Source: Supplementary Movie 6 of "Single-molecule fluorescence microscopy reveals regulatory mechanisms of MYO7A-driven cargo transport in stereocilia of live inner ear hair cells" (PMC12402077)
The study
The authors image single molecules of the motor protein MYO7A in stereocilia (F-actin-based protrusions on the apical surface of hair cells) in live explants of neonatal mouse utricle and saccule, and test how its tail, dimerization and tethering affect its behaviour.

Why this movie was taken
It tests a mutant, HaloTag-MYO7A-ΔSH3-ΔM/F2, lacking the tail's SH3 and second MyTH4-FERM domains, a truncation designed to remove tail-mediated autoinhibition of the motor. The vestibular hair cell (postnatal day 2) was transfected by gene gun; 0.3 nM JFX554 HaloTag ligand labels only a small portion of the molecules. The one channel is shown in inverted grayscale, so darker means more JFX554 fluorescence. Magenta circles are added by the authors to mark a tracked molecule. Single plane, one frame per second (100 ms exposure), clock 0 to 119 s, about 37 °C. Scale bar 5 µm. The frames do not label the cell body or stereocilia tips.

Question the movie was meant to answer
How do individual molecules of this truncated MYO7A behave in stereocilia over time: do they change position, and if so, in what manner?

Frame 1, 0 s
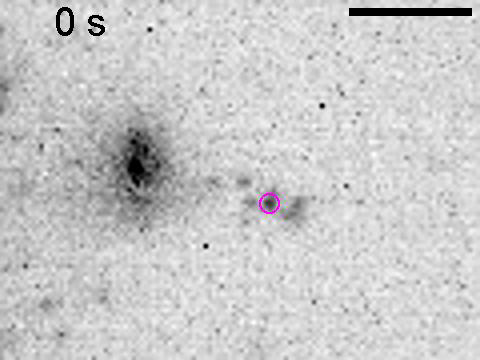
A vestibular hair cell senses head movement with its stereocilia, protrusions packed with parallel actin filaments whose barbed ends point to the tips. MYO7A is a barbed-end-directed motor, so active transport should carry it tipward. Other work places it near the upper tip-link anchor, where it is thought to help tension the mechanotransduction machinery. Biochemical studies show that its tail can fold back onto the motor head and suppress ATPase activity. The mutant here lacks SH3 and the second MyTH4-FERM domain, which should relieve that brake but also removes binding sites for partners. The test is whether an uninhibited motor walks, diffuses, or stays bound, since a single-headed myosin would not be expected to take many successive steps without dimerization or tethering.

At the start, the dense JFX554 signal probably marks labelled motors pooled in the cell body or apical cytoplasm. A few separate, fainter spots lie away from it, probably within stereocilia, so some truncated MYO7A appears to have entered the bundle already. The circled molecule sits 5–6 µm from the densest signal, compact enough to suggest it is bound or moving slowly during the 100 ms exposure. A more diffuse patch lies just beyond it, perhaps several motors or out-of-focus ones. One frame cannot show motion or its direction.

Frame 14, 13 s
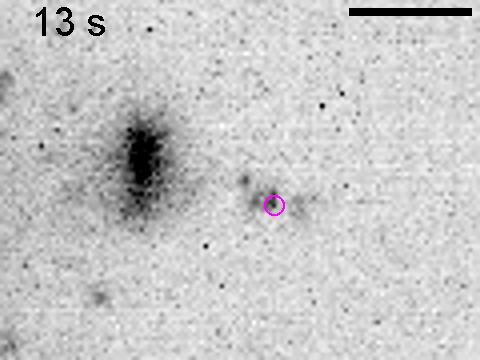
The tracked MYO7A stays bound in one small region and has barely begun to move. The authors' circle shifts about 0.2 µm in 13 s, but the spot inside it shifts only about 0.1 µm away from the dense pool, roughly 7 nm/s. A freely diffusing protein would probably have left or blurred within one exposure, so the motor is probably held on actin, either directly or through a partner. The neighbouring spot nearer the pool hardly moves along the row, which argues against drift of the whole bundle. Slow stepping toward the barbed ends is possible, since MYO7A is a slow motor in biochemical work, but a shift this small could equally be jitter or localisation error, and other motors lie close enough to blur into the spot.

The faintest spot closest to the pool is lost after about 2 s, by bleaching, detachment or leaving the plane. The pool itself looks longer and denser, but its signal fluctuates; labelled motors redistributing or a small focus change could explain this, so it does not show recruitment.

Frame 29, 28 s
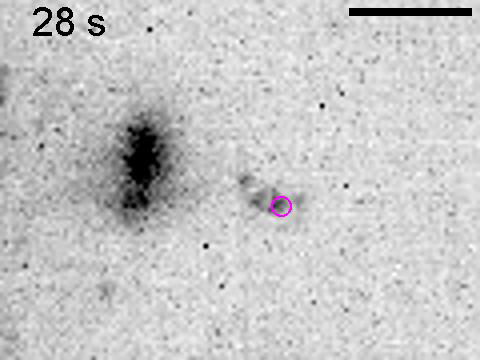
The tracked MYO7A now creeps away from the dense pool, which makes slow, directed movement along actin more likely than jitter. The spot advances about 0.2 µm in 15 s, bringing the total to about 0.35 µm in 28 s; the circle, drawn slightly ahead of it, suggests about 0.5 µm. Progress is uneven: the molecule almost stalls until about 18 s, edges forward, moves roughly 0.2 µm around 26 s, then pauses again. Neighbouring spots move far less along the row, so the bundle is not carrying it along. Actin turnover is also an unlikely driver, because utricle stereociliary cores are stable, with turnover restricted to the tips (PMC4411292).

Pauses and runs would fit a motor released from its tail brake whose stepping depends on intermittent dimerization or tethering, but that is a guess. Several spots lie within a few hundred nanometres, so a swap of identity could mimic the late advance. The pool flickers but averages roughly 40% darker than in the first seconds. That could be more labelled motor in the plane or a slow focus change, so it does not by itself show loading, but it argues against depletion.

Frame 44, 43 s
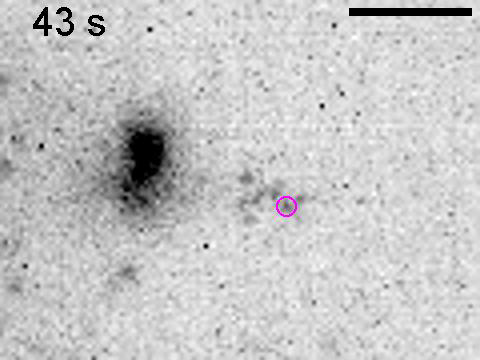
The tracked MYO7A remains bound and keeps its net drift away from the dense pool, but this interval is not a smooth run. The spot advances about 0.3 µm between 28 and 30 s, holds until about 36 s, slips back by about 0.15 µm until 42 s, then recovers at 43 s; the circle follows the setback late. The total is roughly 0.7 µm in 43 s. Such brief advances separated by holds look more like bursts than steady walking, although a handover between nearby motors could mimic them.

The neighbouring spot nearer the pool shifts the same way at similar times, by about half as much, so some of the movement is probably stereocilia swaying. That weakens my earlier claim that the bundle contributes nothing. Slow barbed-end stepping still fits the long-term trend.

A second motor, held about halfway between the tracked molecule and that neighbour, is lost at about 36 s, by detachment, bleaching or blinking; weak signal returns there only intermittently. Other motors appear for about a second between the pool and the bundle, notably at 38 and 40 s. They are probably binding briefly or crossing the focal plane, so persistent attachment is not universal. The pool fluctuates without a trend within this interval.

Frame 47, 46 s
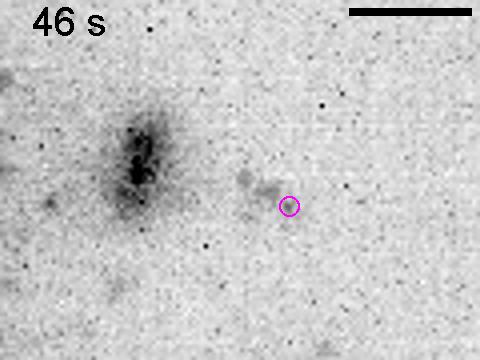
The tracked MYO7A stays bound and regains ground away from the dense pool. Its circle holds still until 44 s, advances about 0.12 µm by 45 s and stays there at 46 s, bringing the total to roughly 0.8 µm, still close to 20 nm/s on average. The neighbour nearer the pool does not follow and slips slightly the other way, so bundle sway is a poor explanation for this advance. One such advance is only about a camera pixel, so it supports slow motor stepping mainly by extending the longer trend.

Other labelled motors are less firmly held. A spot just beyond the tracked molecule is gone by 44 s, probably after unbinding, bleaching or leaving the plane. On the far side of the pool, spots appear about 1 µm apart in successive seconds without a consistent direction, which could be one diffusing molecule or several brief visitors. The pool dims, but within its earlier flicker.

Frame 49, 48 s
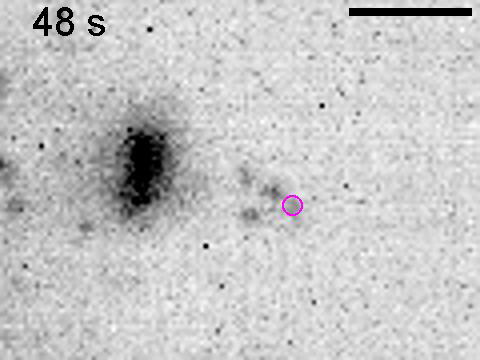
The tracked MYO7A stays bound and inches further from the dense pool, by about 0.1 µm in 2 s, bringing the total to roughly 0.9 µm, still close to 20 nm/s on average. The step alone is only about a camera pixel, and at 48 s its signal is fainter, so that position is less certain. Its closest neighbour also shifts the same way, although that blurred spot changes shape and may be more than one motor. Sway of the stereocilia could therefore contribute; the long trend remains the better evidence for slow stepping.

Other motors are more mobile. Beyond the pool, a spot appears about 1.3 µm away after one second and 0.4 µm further in the next. If this is one molecule, it is probably diffusing or only briefly attached. A clearer spot between the pool and the tracked motor at 48 s could be new binding or a return to focus. The pool darkens again, which reverses its dimming at 46 s and argues against steady depletion.

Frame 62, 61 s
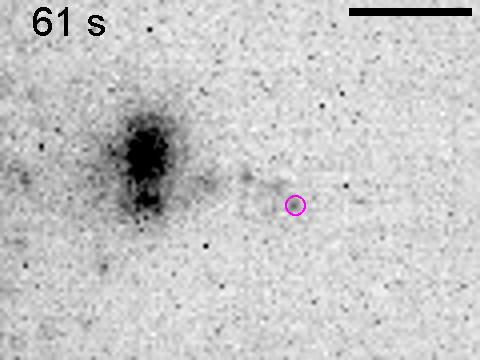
The tracked MYO7A has mostly stalled but stays bound. Its circle advances about 0.13 µm away from the dense pool by 52 s, then holds to within about a pixel through 61 s, ending as a compact spot. The total is about 1 µm, and the average has slipped to roughly 17 nm/s, so the earlier figure of about 20 nm/s should be read as an average over short advances and pauses. The molecule may be waiting between steps, blocked, or near the end of its track; with the tip unlabelled, arrival there is only a guess.

A motor nearer the pool keeps its place throughout, so whole-bundle drift is small, and removing SH3 and the second MyTH4-FERM domain does not keep every molecule moving. A spot beside it fades and is lost by 57 s, through unbinding, bleaching or defocus. The pool looks more divided at 61 s, but only in that frame, so redistribution is not established.

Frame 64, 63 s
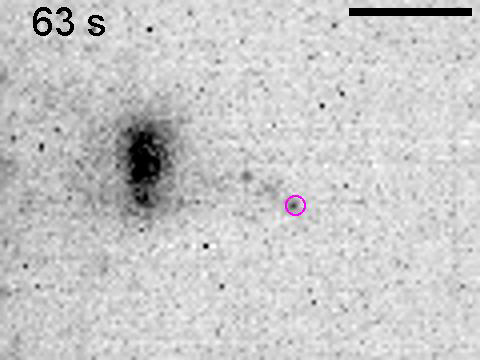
The tracked MYO7A stays bound and does not advance, extending the stall that began at about 52 s to roughly 11 s. Two seconds alone would reveal little, but at its earlier average pace it should have covered nearly 0.2 µm over the whole stall, so this is probably a real pause. Stalled stepping, tethering or a blocked track could each explain it.

The motor is weaker at 62 s and returns as a compact, darker spot at 63 s. The stationary neighbour nearer the pool changes by no more than its ordinary flicker, so the two do not clearly change together. Dye fluctuation, photon noise or a slight focus change is enough to explain the dip, with no need for unbinding and rebinding.

Less stable signals lie closer to the pool: a diffuse patch on its bundle side fades by 62 s, and a faint spot on the far side blurs and is lost by 63 s, through diffusion, detachment, bleaching or defocus. The pool's two parts nearly merge at 62 s, then it dims and looks divided again, so there is still no sign of lasting redistribution.

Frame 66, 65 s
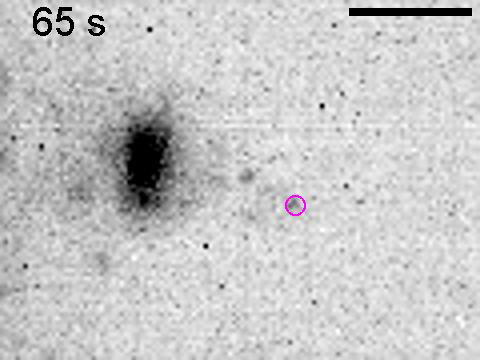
The tracked MYO7A stays bound and still does not advance, lengthening its stall to about 13 s. At its earlier pace of nearly 20 nm/s it would have moved about 0.25 µm in that time, so the pause looks increasingly real, though its cause is still open.

The motor stays compact at 64 s and weakens at 65 s. The stationary neighbour looks narrower at 64 s and rounder at 65 s, but its strength barely changes, so it has not come and gone. Dye fluctuation or photon noise can account for both, with neither motor necessarily detaching.

A diffuse signal between these two motors is lost by 64 s, so another molecule has probably moved on, detached, bleached or left focus. The pool darkens and its parts nearly merge again, so the division at 63 s was not lasting redistribution.

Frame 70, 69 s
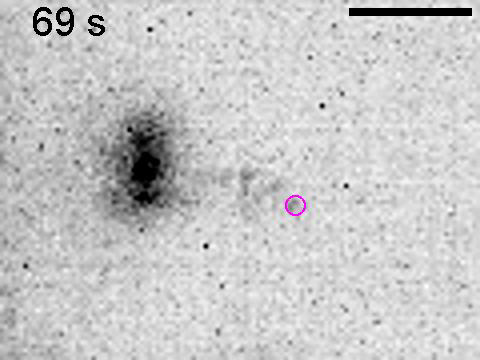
The tracked MYO7A still does not advance, so its stall now lasts about 17 s. At roughly 20 nm/s it would have covered about 0.35 µm, around three camera pixels, so a pause is now much more likely than localisation error. Losing the tail brake evidently does not keep this motor stepping, but whether it is tethered, blocked or at the end of its track remains open. Its signal weakens by 69 s, so bound residence is less certain in that frame.

The neighbour nearer the pool keeps its place through 67 s, then fades and blurs as diffuse signal appears between it and the tracked motor. Faint signal now extends from the pool side toward the tracked molecule, probably several weakly held or slightly defocused motors in the bundle rather than one moving molecule. Beyond the pool, a spot at 67 s is gone a second later, consistent with diffusion or brief binding. The pool's dimming at 69 s accompanies the other fading, so a small focus shift could contribute, and depletion is not shown.

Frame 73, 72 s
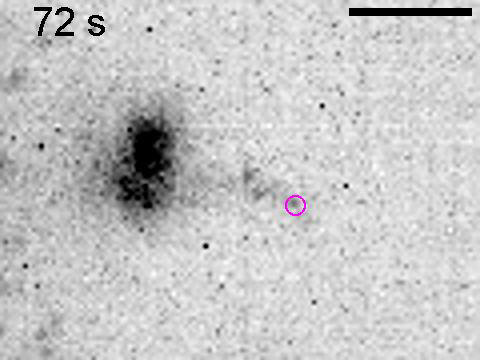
The tracked MYO7A remains at the same site, extending its stall to about 20 s. It sharpens into a compact, darker spot at 71 s before dimming again, so its weakness at 69 s was probably blinking, noise or a focus shift rather than detachment, although another motor binding at the same site cannot be excluded. At roughly 20 nm/s it would have moved about 0.4 µm during this stall. The truncated motor can therefore probably stay attached without advancing, but these frames cannot separate tethering from a blocked track or arrival near a tip.

Motors between this molecule and the pool hold less steadily. A spot about 1 µm back toward the pool is clear at 70 s, lost from that place at 71 s, and faint signal lies there again at 72 s, suggesting brief binding, exchange or defocus. The pool darkens by 71 s and its densest part changes shape, reversing the earlier dimming and again giving no evidence of steady depletion.

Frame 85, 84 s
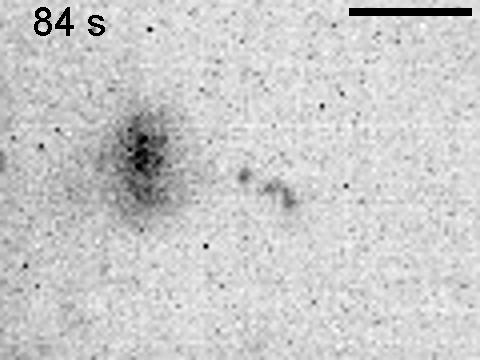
The tracked MYO7A stays bound without advancing until its track ends after 80 s. Its circle holds to within about 0.1 µm, and the spot itself shows no net movement, so the stall that began near 52 s lasts at least 28 s, time enough for about 0.5 µm at the earlier pace. The motor therefore advanced and then became held, whether tethered, blocked or at the end of its track.

Loss of the circle does not show detachment. The spot is strong at 74 s, weakens by 78 s, persists faintly at 81–82 s and is clear again at the same site at 83 s. At 84 s it lies about 0.25 µm back toward the pool, but the spot nearest the pool shifts by the same amount in the same direction in that second. Stereociliary sway is therefore much likelier than slippage and rebinding of one motor.

Two motors nearer the pool also persist: the nearest keeps its site, and the middle one stays within about 0.3 µm in its clearest frames, so prolonged binding is not unique to the tracked one. The pool darkens around 76–80 s, then dims sharply by 84 s as the nearest bundle spot sharpens, which suggests a focus change more than depletion.

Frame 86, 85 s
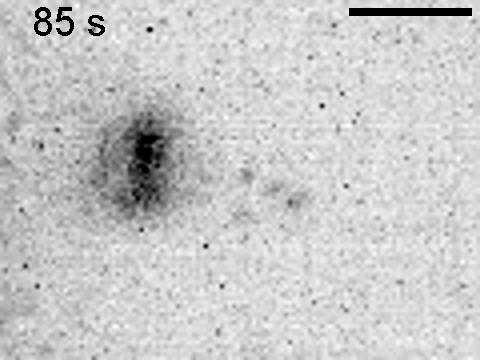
The three MYO7A spots in the bundle stay in place relative to one another, so they are probably still bound. All of them shift away from the pool in this one second, by about 0.1 µm for the nearest and 0.2 µm for the farthest, and the densest part of the pool shifts a similar way. Shared movement fits sway of the stereocilia or the whole cell better than three motors stepping together, especially as 0.2 µm/s would be about ten times the tracked molecule's earlier pace. The farthest spot therefore regains part of the 0.3–0.4 µm lost at 84 s, making sway a likelier cause of that setback than slippage.

The bundle spots blur and fade while the pool darkens, reversing the change at 84 s and again pointing to focus rather than detachment or loading. A faint diffuse patch appears to one side of the row of spots, perhaps a briefly visiting or defocused motor, but one frame cannot show binding.

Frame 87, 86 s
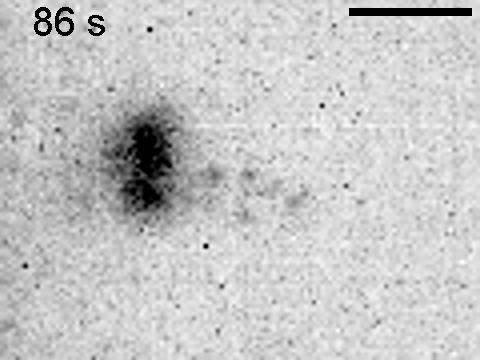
Another truncated MYO7A molecule has probably come into view between the pool and the bundle spots. A soft spot appears at 86 s about 1.3 µm poolward of the nearest bound motor, where there was only faint haze a second earlier. It could be a motor entering a stereocilium, one binding briefly after diffusing, or one coming into focus; its blur and single appearance cannot separate these.

The bundle motors remain bound, although the middle one is barely above background. The nearest and farthest each move about 0.1 µm further outward together, which brings both back close to where they lay before the backward shift at 84 s. A shared shift and return is what sway of the stereocilia would give, rather than sustained stepping. The patch beside the row is still there, now slightly more compact, so that molecule may be held rather than just passing.

The pool darkens strongly, with a narrow gap between its two parts. One second is too short for much new protein to accumulate, so focus or rapid redistribution is likelier than loading.

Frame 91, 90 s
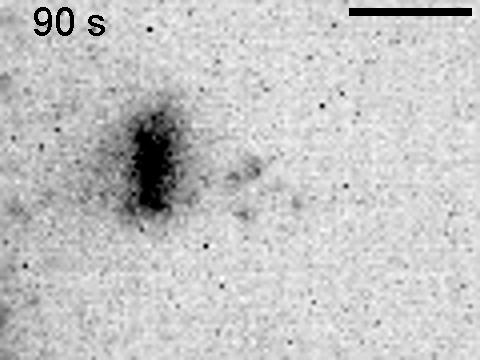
The motor beside the row now looks bound rather than passing. It stays within about 0.1 µm from 86 to 90 s, so the truncated MYO7A is probably held on actin there, directly or through a partner. The farthest bundle motor also keeps its place to within about 0.1 µm, while the middle one is clearest at 88 s and nearly lost by 90 s. The nearest wanders about 0.2–0.3 µm without a steady direction and looks elongated at 90 s, suggesting local sway or a second molecule close by rather than stepping.

The motor seen on the pool side at 86 s does not persist: it is gone by 87 s. Faint signal returns about 0.5 µm further out at 89 s and becomes a spot about 0.2–0.3 µm beyond that at 90 s. As one molecule this would average about 0.2 µm/s, ten times the tracked motor's pace. MYO7A can move actin at about 0.19 µm/s in vitro (PMC10982375), so speed alone does not exclude walking, but the gaps between sightings make diffusion or separate brief visitors likelier. The pool's gap closes, so its division was again transient.

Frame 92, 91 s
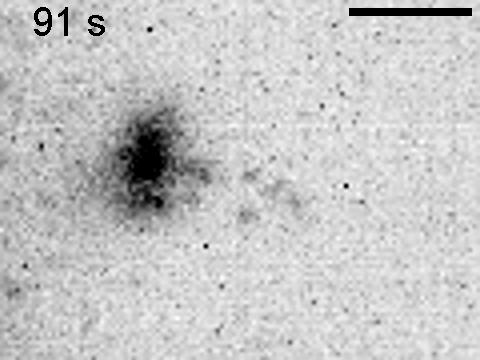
The truncated MYO7A that seemed to move outward between the pool and the bundle is not making a sustained run. Its 90 s spot is gone at 91 s, and a darker, irregular signal lies about 1.2 µm back toward the pool, joined to the pool by faint haze. If this were one molecule, it would have moved toward the pool far faster than the tracked motor ever did, so diffusion or separate brief visitors remain likelier than walking. Faint signal was already near that site at 90 s, so binding, a return to focus or several motors at the pool's edge could also explain it.

The bundle motors hold their places better. The middle one reappears near its old site, so its near-loss at 90 s was probably blinking or defocus. The motor beside the row stays put, though blurrier, and the nearest and farthest shift only 0.1–0.3 µm. The pool's lower part fades in this one second, too briefly to show depletion.

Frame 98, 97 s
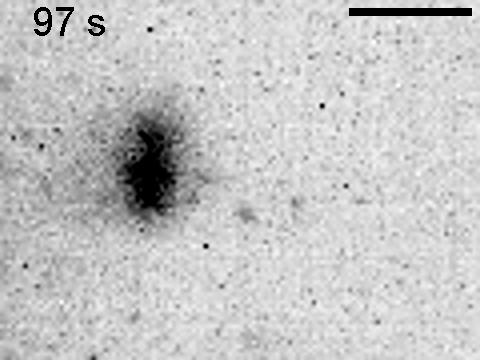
The bound MYO7A nearest the pool along the row, which had held its site since the first frame, disappears in one step: it is clear at 92 s and at background by 93 s, without moving off first. The motor beside the row and the farthest motor stay visible, so a uniform focus change is a poor explanation. A sudden loss fits one dye bleaching or going dark, or the motor letting go; a slight tilt of one stereocilium is also possible. After more than 90 s at one site, this truncated motor could evidently stay held without progressing. The middle motor shows only faintly at 93 and 95 s.

The other two keep their places to within roughly 0.1–0.15 µm from 91 to 97 s. At about 20 nm/s, six seconds of stepping would cover only 0.12 µm, so this alone cannot exclude slow movement. However, the motor beside the row has held since about 86 s, which makes a pause or tethering more likely. The irregular signal at the pool's edge is gone by 92 s, consistent with a brief visitor.

The pool's densest part shifts about 0.4 µm along its long axis without carrying the bound motors along, so redistribution or local focus is likelier than movement of the whole cell.

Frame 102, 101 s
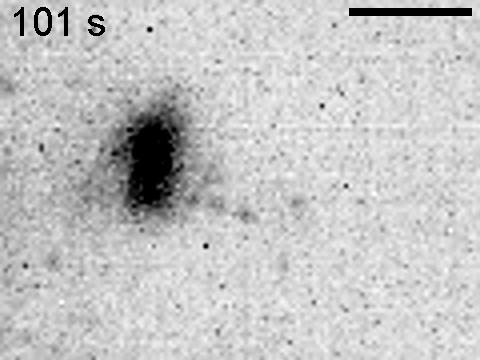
Two truncated MYO7A motors remain bound while others come and go near the pool. The farthest motor and the one beside the row stay within about a camera pixel from 97 to 101 s, although both fluctuate in strength. The latter has now held since about 86 s; at roughly 20 nm/s it would have covered about 0.3 µm, so a genuine pause or tethering is more likely than unnoticed slow stepping.

Between it and the pool, a diffuse signal at the pool's edge at 99 s is followed by a clearer spot about 0.7 µm further out at 100 s and one about 0.3 µm beyond that at 101 s. As one molecule this would average about 0.5 µm/s, some 25 times the tracked motor's pace, so diffusion or separate brief binding is likelier than walking. Signal also reappears near the 99 s site at 101 s, favouring more than one motor.

The pool's shift at 97 s reverses, again showing fluctuation rather than lasting redistribution.

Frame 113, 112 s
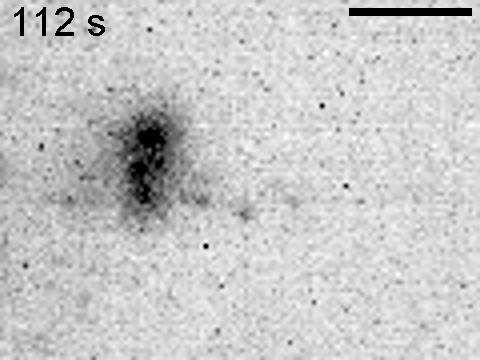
The truncated MYO7A motors mostly hold their positions over this interval, with no sustained outward run. The motor beside the row, about 2 µm poolward of the farthest one, stays within about 0.1–0.2 µm in most frames from 101 to 112 s, extending its hold to about 26 s. At 20 nm/s it would have covered about 0.5 µm, so it is paused or tethered rather than stepping slowly. It becomes a blurred elongation toward the pool at 108 s and is about twice as bright at 111 s only. A second labelled motor joining it briefly would fit both changes, though focus or dye fluctuation could contribute.

The farthest motor fluctuates in strength but ends close to its starting place; at 20 nm/s it would have gained about 0.2 µm, so slow stepping is unsupported but not excluded.

The fast sequence at the pool's edge does not continue outward to the motor beside the row. Its last spot lay more than 1 µm short of that motor, and signal reappears near that spot at 103 and 107 s with gaps between, while other edge signals shift in both directions. Brief binding or exchange among several motors fits better than a run. The pool's sharp dimming at 112 s resembles earlier reversible dips and does not show depletion.

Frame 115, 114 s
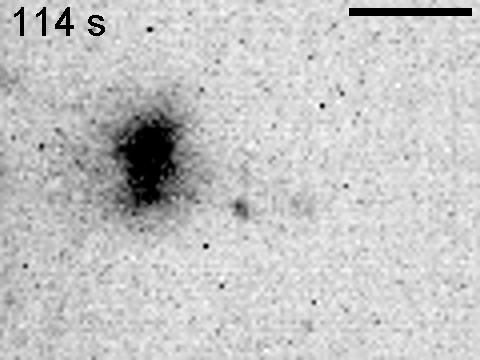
Two truncated MYO7A motors remain near their sites in the bundle, probably still held on actin, but neither makes a clear run. The one nearer the pool keeps its place at 113 s, then darkens and elongates by 114 s, its centre about 0.2–0.3 µm off, slightly toward the pool. The farthest signal spreads outward and blurs, its centre shifting about 0.3–0.4 µm in 2 s. As stepping, that would be roughly ten times the tracked motor's earlier pace, so local sway, defocus or a second molecule close by is likelier. Because the two shift in different directions, sway of the whole bundle cannot explain both.

A weaker motor at the pool's edge fades at 113 s and is lost by 114 s, consistent with brief binding, bleaching or defocus. The pool darkens and its parts merge again, so the dip at 112 s was indeed reversible and the labelled motors there were not depleted.

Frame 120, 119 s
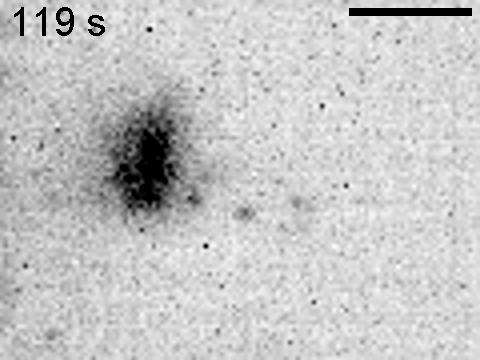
Another truncated MYO7A briefly joins the two motors already held in the bundle. It appears at 115 s, between them along the row but about 1 µm to one side. It stays within about 0.4 µm through 118 s and is almost gone at 119 s. That suggests a few seconds of actin binding, ended by release, bleaching or defocus.

The other two motors remain near their sites without stepping outward. The farthest sharpens and returns to its usual place, so its outward spread at 114 s was not stepping. The nearer one is about twice its usual brightness at 115 s, then drops back and settles about 0.2 µm away, at the site it has held since about 86 s; a second motor visiting that site would fit. At the pool's edge, signals change place by 0.5–1 µm between seconds, probably exchange among several motors.

Overall, one tracked motor crept about 1 µm at roughly 20 nm/s, in bursts, and then stalled, while others held still for 30 to 90 s or visited briefly. The truncated motor can therefore move slowly, probably toward barbed ends, but does not always do so; nothing here reports that loss of the tail brake is what made it move, and the cause of the stall remains unresolved.

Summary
In hair-cell stereocilia, parallel actin filaments have their barbed ends at the tips, and MYO7A walks toward barbed ends. Its tail can fold back and inhibit the motor (PMC10982375). The truncation should release that brake but also removes partner-binding sites. At 0 s, sparse labelled motors lie apart from a dense pool, probably the apical cytoplasm, so some mutant protein has probably entered stereocilia. The tracked spot barely moved until about 18 s, then advanced to about 0.9 µm away from the pool by 48 s. It moved in bursts of 0.2–0.3 µm separated by holds, with a setback around 37–42 s, part of which was probably bundle sway; the average was near 20 nm/s. It stalled at about 1 µm from roughly 52 s until its track ended after 80 s, and signal stayed at that site afterwards. One neighbour nearer the pool held its site until 92 s and vanished in one step. Another motor, beside the row, held from about 86 s to the end, while others appeared for seconds. From 82 to 119 s, no spot made a sustained outward run. The pool flickered but darkened overall, by about half between the first and last 15 s. More labelled motor in the plane or slow axial drift could explain that; depletion cannot.

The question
The movie answers this partly. It shows that one truncated MYO7A can change position by slow, uneven movement in one net direction, followed by a pause: compare the circle at 0, 48 and 72 s. The neighbour in those frames moves less than 0.1 µm along the row, though about 0.3 µm sideways, which argues against whole-bundle drift. In the study's HaloTag-actin movie, a marked stably bound spot moved by only about 0.25 µm over 100 s. In its movie of the RK/AA point mutant, which also disables autoinhibition, the marked molecules moved 0.8–1.7 µm away from the body at about 20–70 nm/s with pauses, so this behaviour is not peculiar to the truncation. Other molecules stay bound without clear progress, and some visit briefly, as at 115–118 s. Movement is probably tipward, but tips are unlabelled. Nearby motors could swap identity, sway contributes, and one tracked molecule cannot give a typical speed or the fraction that moves. Nor does this movie alone show that brake removal caused the movement, or whether dimers or tethering sustain it.

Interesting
1. Signal stays within about 0.2 µm of the stall site in nearly every frame from 52 to 119 s, well beyond the end of the track, apart from a shared sway at 84 s and a blur at 114 s. Another patch lay within about 0.3 µm of it during the first 24 s, before the tracked motor arrived. The same motor may have stayed, or the site may be a tip, an obstacle or a docking complex that holds motors in turn. Confidence: moderate for the site, low for its identity. Test: label tips and upper tip-link proteins, and use two-colour sparse labelling.

2. A second site, beside the row, holds signal continuously from about 86 to 119 s, after only scattered appearances within about 0.4 µm around 48–54 s and at 79 s. It is twice as bright for single frames at 111 and 115 s. Repeated binding at a preferred site is possible; blinking or defocus could mimic it. Confidence: low. Test: map binding positions over longer, multi-plane recordings with an actin label.

3. Moving and held motors coexist in one bundle. They could differ in dimerization, in remaining partners or in motor activity, or a held motor could be at the end of its track. Confidence: moderate for the difference, low for its cause. Test: compare motor-dead, forced-dimer and full-length MYO7A, and measure brightness and bleaching steps.

